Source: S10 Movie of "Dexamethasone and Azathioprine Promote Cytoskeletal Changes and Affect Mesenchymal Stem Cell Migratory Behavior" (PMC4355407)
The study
The authors culture mesenchymal stem cells from human term chorionic membrane with azathioprine (1 µM) or dexamethasone (10 µM), two drugs used for inflammatory bowel disease, for 24 h or 7 days, and examine viability, cell shape, actin, focal adhesion kinase and migration.

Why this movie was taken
It is the 7-day dexamethasone condition of the migration assay, one of a set with control, vehicle and azathioprine movies. After treatment, cells were detached and replated on fibronectin-coated (2 µg/ml) glass-bottomed dishes in medium with 10% serum for 1 h before imaging. Single panel, phase contrast, 10x objective, no fluorescent marker. One frame every 10 min for 20 h; the printed clock runs from 01:00 to 21:00 (read as h:min). Coloured dots and lines drawn on the frames appear to be tracks of individual cells; the paper does not explain the colours in the movie, and not every cell is marked in the first frame. No scale bar.

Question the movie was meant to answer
How do cells treated with dexamethasone for 7 days move over 20 h, in speed and in spatial trajectory?

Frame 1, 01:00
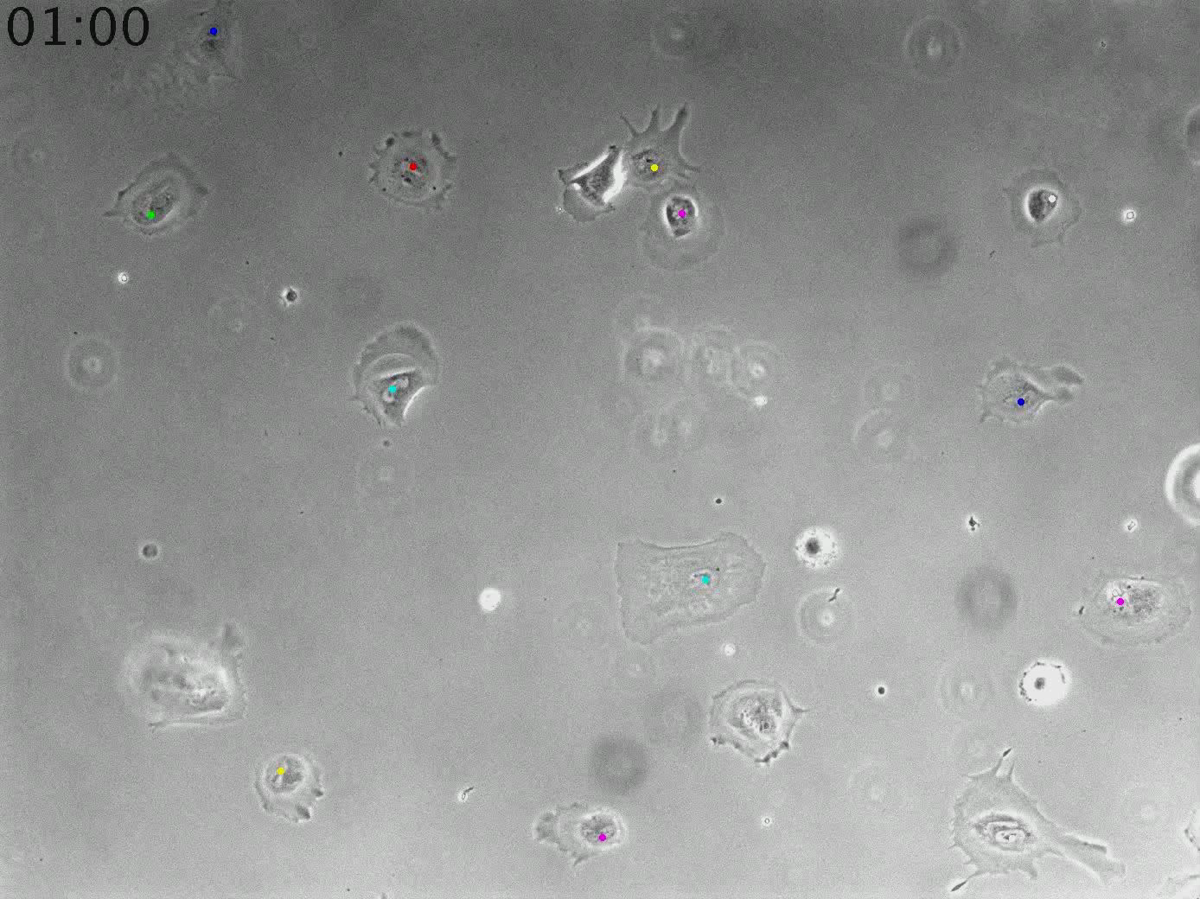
These are mesenchymal stem cells from human chorionic membrane, detached after seven days in dexamethasone and now rebuilding their grip on fibronectin. Integrins bind the fibronectin and recruit focal adhesion kinase and actin. Arp2/3-driven actin polymerization then pushes out lamellipodia, while myosin II contracts the body and adhesions at the rear let go. Net migration needs this cycle biased to one side. Dexamethasone acts mainly through the glucocorticoid receptor on transcription, and in other cell types it often reinforces actin bundles and adhesions. The experiment asks whether a week of exposure has altered how fast, and how persistently, these cells travel.

About an hour after replating, the cells are at mixed stages of spreading. A few remain round and phase-bright, so they are barely attached or possibly dying. Many have a thick, granular centre ringed by a thin lamella with small spikes around the edge, which suggests spreading without a chosen front. Others are already asymmetric: one has a broad fan opposite a concave, bright edge, probably front and contracted rear, and another has a long tail-like extension. One cell is very flat and polygonal. Most cells stand alone, apart from a touching group of three, so contact should influence few paths at first. A single frame cannot show speed or direction.

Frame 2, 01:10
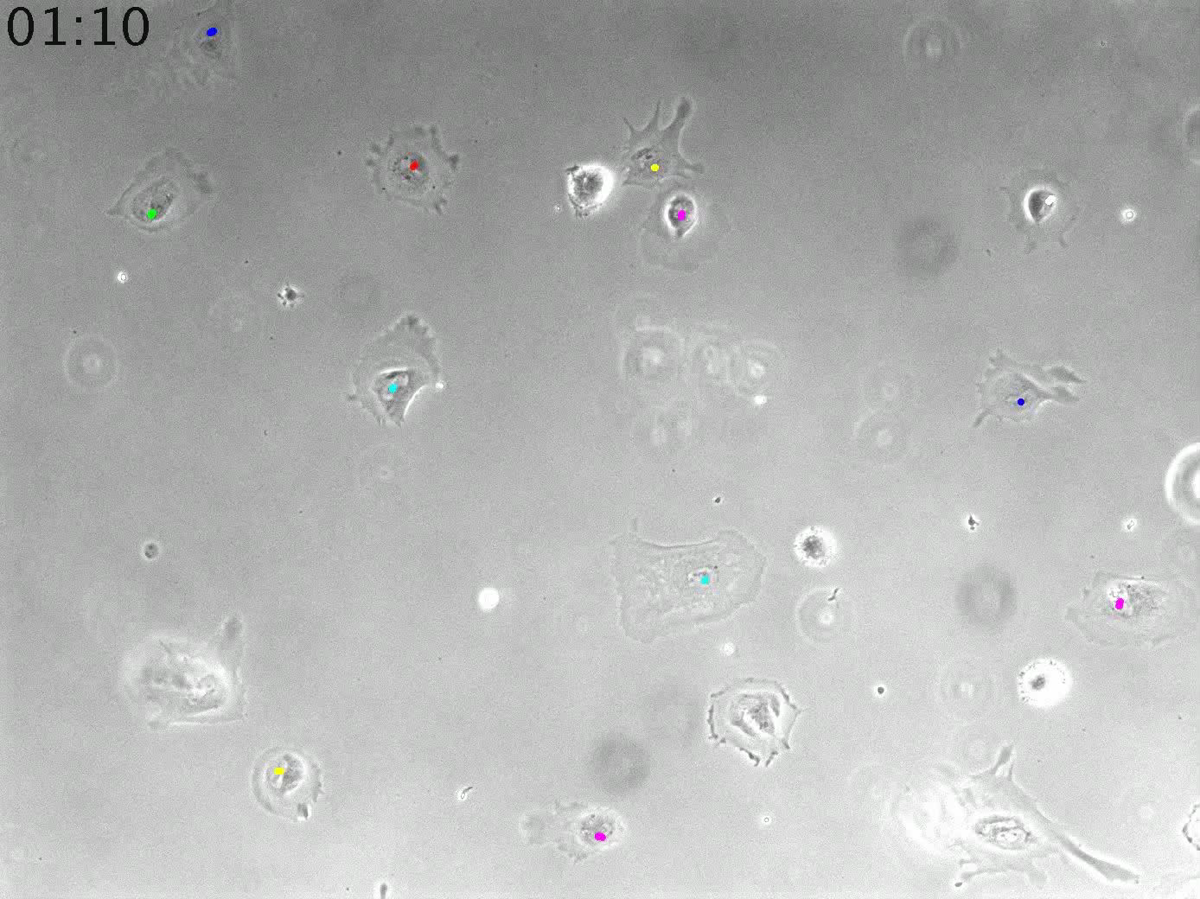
Over these ten minutes the cells remodel their edges while their bodies stay almost in place: the tracked points shift by only a tiny fraction of a cell width. Actin assembly is therefore running ahead of translocation, as expected while adhesions are still maturing. The cell with the broad fan pushes its margin outward into a ragged, ruffled edge, but its concave rear holds. One of the right-hand cells extends a new process from its lower left side, another spreads a lobe, and the flat polygonal cell sends out a thin spike.

The exception is the unmarked member of the touching trio, which pulls in its angular margins and becomes a round, phase-bright ball with a rough surface. Its adhesions have probably yielded to myosin-driven cortical contraction. Failed spreading, early death or mitotic rounding could all look like this; respreading, division or persistent blebbing would tell them apart. The two round cells near the flat cell and at lower right still have not spread.

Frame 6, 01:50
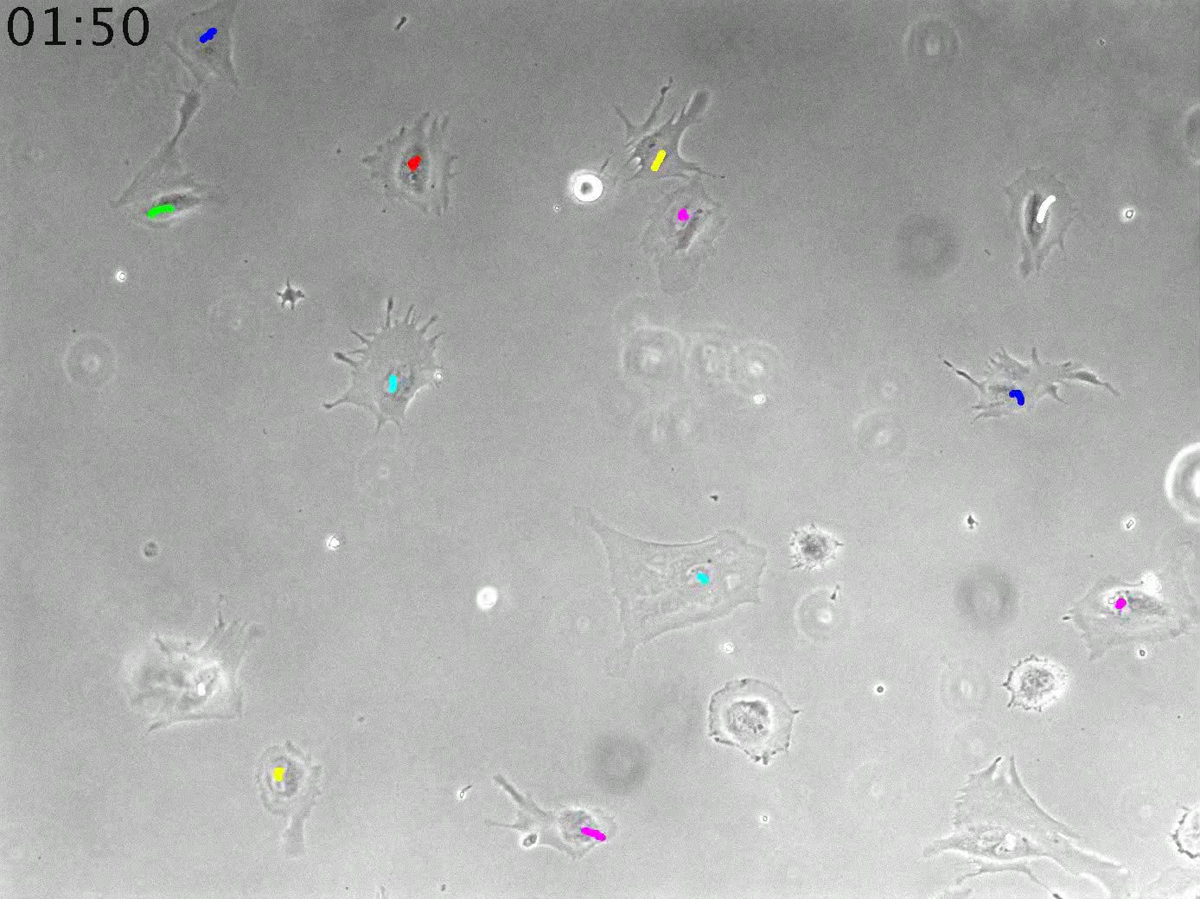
The cells are now gripping fibronectin well enough to flatten, and many are trading broad lamellae for discrete processes, with little net travel yet. Two cells that were still round lose much of their bright halo and put out short spikes, so they were late spreaders, not dead cells. The white-tracked cell flattens from a compact body into a spindle.

The fan cell becomes less clearly polarized: its ruffled margin becomes a row of radial spikes, its concave side relaxes and its centre thins, while its track barely lengthens. Actin bundles probably hold the spikes at adhesions while the membrane between them draws back. Elsewhere, a cell at upper left sends a long, club-tipped process toward its neighbour, and the flat cell draws its spike into a long corner. Competing protrusions like these could pull without net movement.

The rounded trio member neither respreads nor divides yet; it becomes smaller and smooth, with a thin strand still running out on the side of its former neighbour. It has lost most of its grip at least for now, and a temporary release, lasting detachment, death or mitotic rounding all remain possible.

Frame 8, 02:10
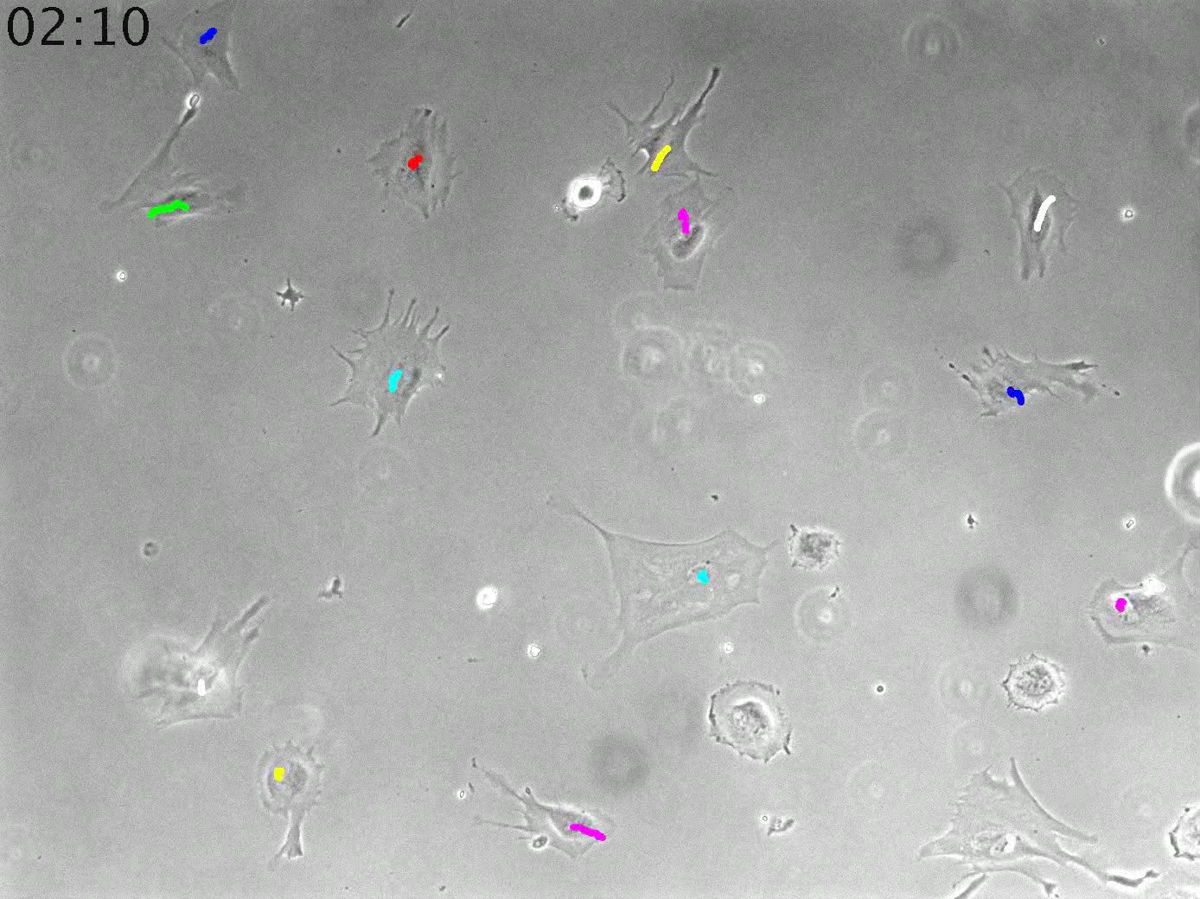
The rounded member of the trio is respreading: a ruffled, dark-edged lamella appears on the side facing its neighbour, then a smaller patch opposite, while the centre stays tall and phase-bright. Its rounding was probably a temporary loss of grip, and actin-driven spreading has resumed without division.

Elsewhere, protrusion starts to become travel in a few cells. The lower trio cell's dense body shifts toward its squared lower lamella, and the cell at the bottom edges toward its branched processes. The green-tracked cell also advances, sideways to its long process, whose tip has become small and bright, so that process is probably an anchor or trailing arm rather than its front.

Other cells only redistribute grip. The right-hand blue-tracked cell shortens its long arm, leaving a speck at the old tip, probably torn-off membrane where adhesion outlasted contraction. The flat cell stretches its left-hand corners outward, yet its centre stays put, consistent with balanced pulling.

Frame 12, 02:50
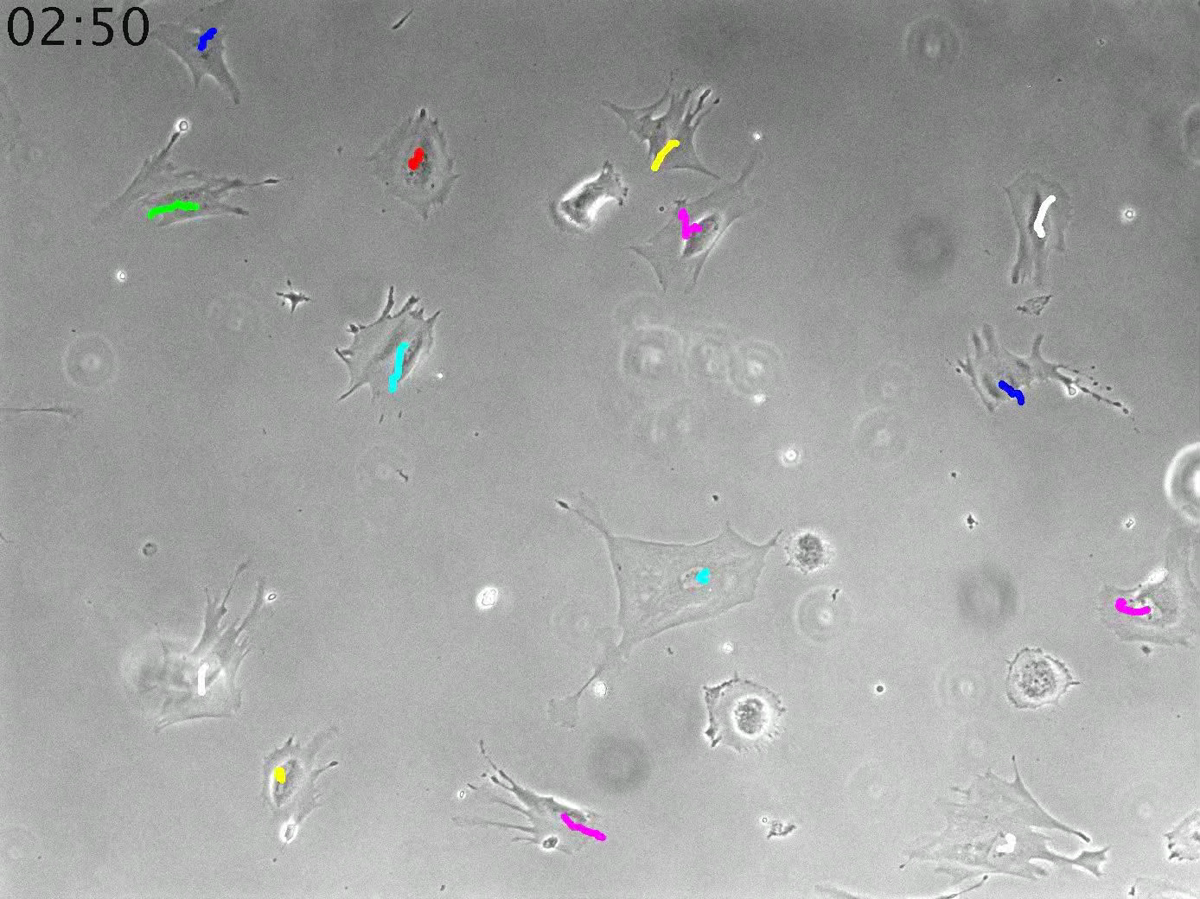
Rear release now turns protrusion into abrupt steps. The fan cell holds on below until 02:20, then its lower spikes let go by 02:30: the rear edge snaps in, two specks stay behind on the fibronectin, and the body jumps toward the row of spikes before almost stopping. Myosin-driven tension probably overcame the rear adhesions all at once. This restores the spiked side as its working front, at least for this step.

Direction is still unstable. The lower trio cell draws its squared lamella into points, stretches along a new diagonal axis and turns away from its earlier downward path. The green-tracked cell extends pointed processes ahead while its bright-tipped arm shortens, supporting a trailing arm. The lower-left yellow-tracked cell reels in its tail without moving its body.

The rounded trio member loses much of its halo and elongates between opposite lamellae, confirming that it was viable. The flat cell lengthens its lower corner, but its centre stays fixed.

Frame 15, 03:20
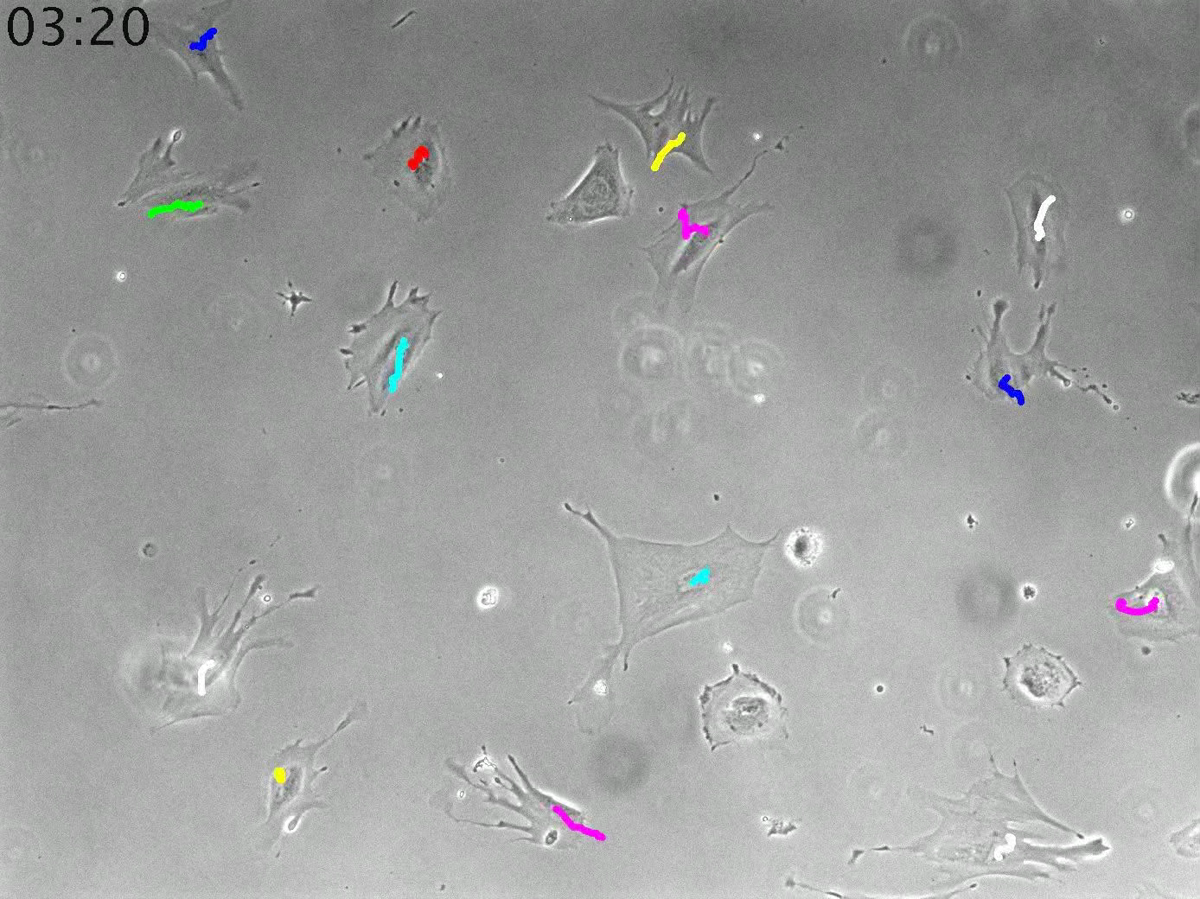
Spreading is now finishing in the late starters. The respreading trio member goes from a tall, phase-bright dumbbell to a flat triangle within about 20 minutes, and its nucleus becomes visible as actin-driven lamellae and new adhesions draw the body down. The late spreader below the flat cell likewise loses its bright centre. By contrast, the round cell beside the flat cell loses its fringe and contracts into a smaller, brighter ball; failed adhesion, early death or another transient rounding all remain possible.

Among the spread cells, protrusion again outpaces travel. The lower trio cell stretches a thin, beaded process past its upper neighbour and extends lamellae below, yet its body hardly moves, as expected if opposite ends pull against each other. The fan cell stalls after its jump, and its rear point lengthens again toward the specks it left behind, so its release produced one step rather than sustained migration. The bottom cell creeps on toward its branched processes, one of the few keeping its direction.

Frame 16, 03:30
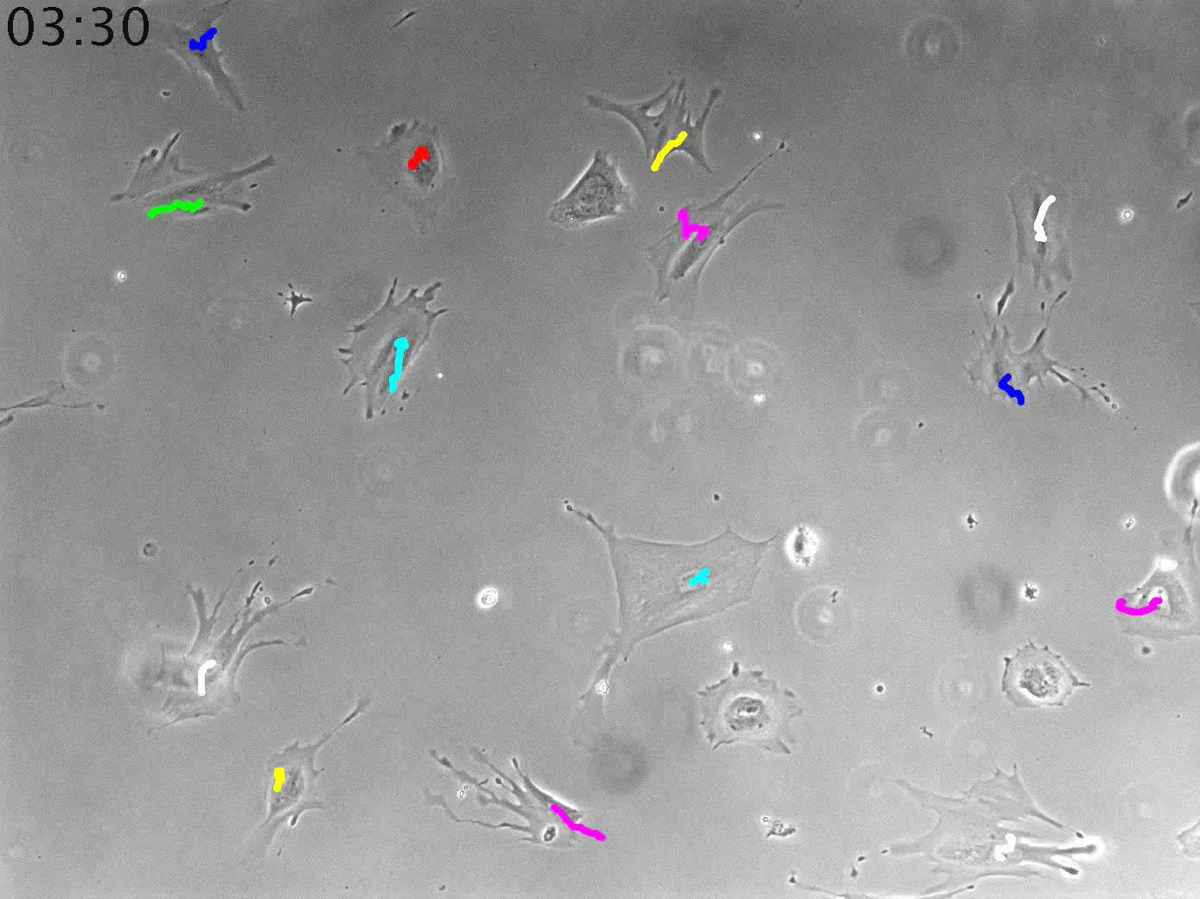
Rear and side arms are now losing their grip while other edges keep building, so the cells reshape far more than they travel. The right-hand blue-tracked cell draws in its tall, club-tipped upper arm and leaves a dark fragment near the old tip; tension probably broke the arm before the adhesion there let go. Its body stays nearly in place, so this retraction is not a step. The lower-right white-tracked cell also pulls in its long left process, leaving specks, while a thin lamella spreads leftward from its upper side, again with little body movement.

Protrusion continues elsewhere: the green-tracked cell lengthens its processes ahead, the bottom cell's branches reach further along its path, and the late spreader below the flat cell widens its fringe. The lower trio cell shortens its beaded process but lengthens the neighbouring lamella. The round cell beside the flat cell becomes a narrower bright oval without respreading, so its fate remains open.

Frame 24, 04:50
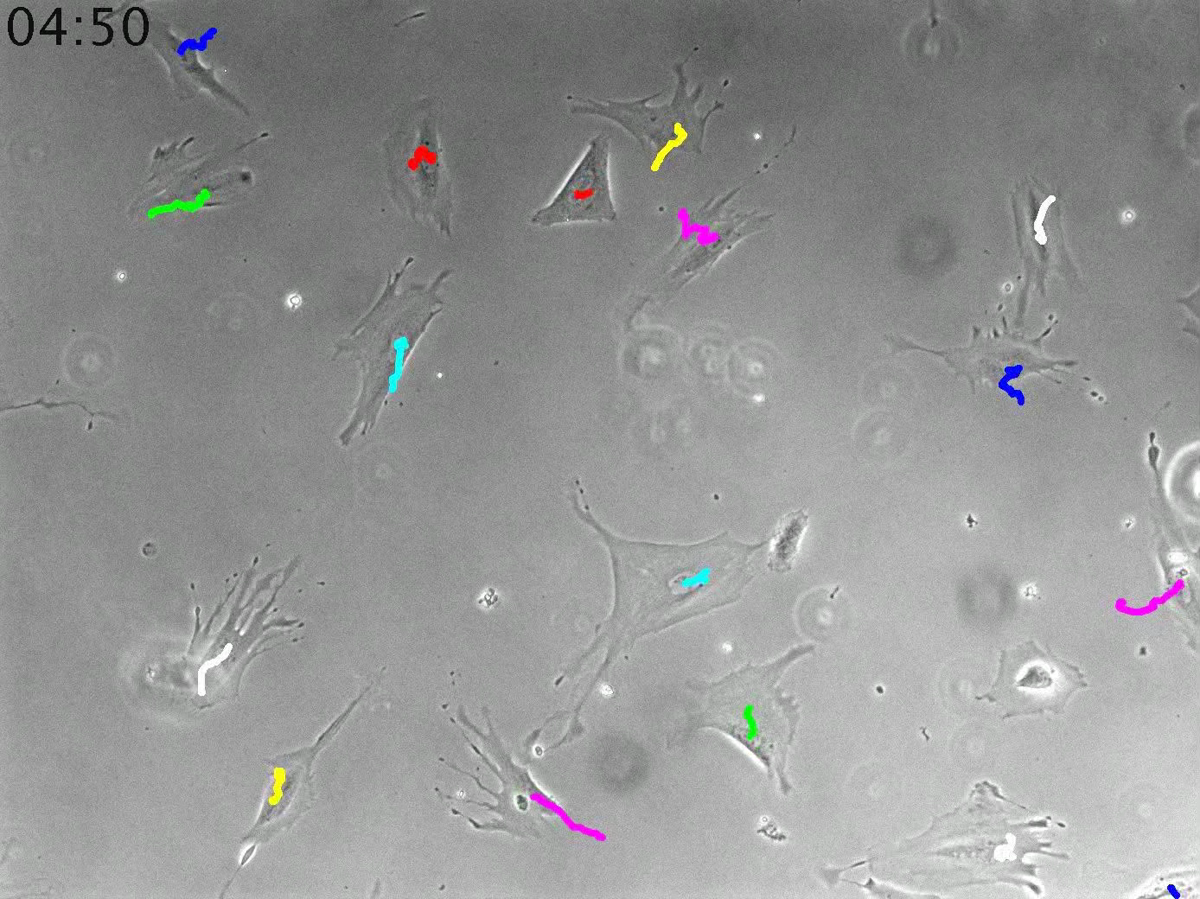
Polarity is now emerging in cells that had spread evenly. The late spreader below the flat cell breaks symmetry by about 04:00: its dense body shifts to one side, lamella grows opposite, and by 04:50 it is a fan with a smooth, concave, bright edge. Myosin-driven contraction probably suppresses protrusion along that edge while actin assembly continues opposite, although the track has so far moved toward the concave side, so no front is proven.

The fan cell instead lengthens into a spindle with little body movement. The right-hand blue-tracked cell draws in its right arm, leaving specks, and grows a long left process while its body edges the other way, so a new protrusion need not set direction. Travel continues in the bottom cell and in the lower-left white-tracked cell, both toward their branched processes.

The round cell beside the flat cell elongates, dims and becomes ragged near that cell's corner. Delayed spreading is now plausible, but degeneration is not excluded.

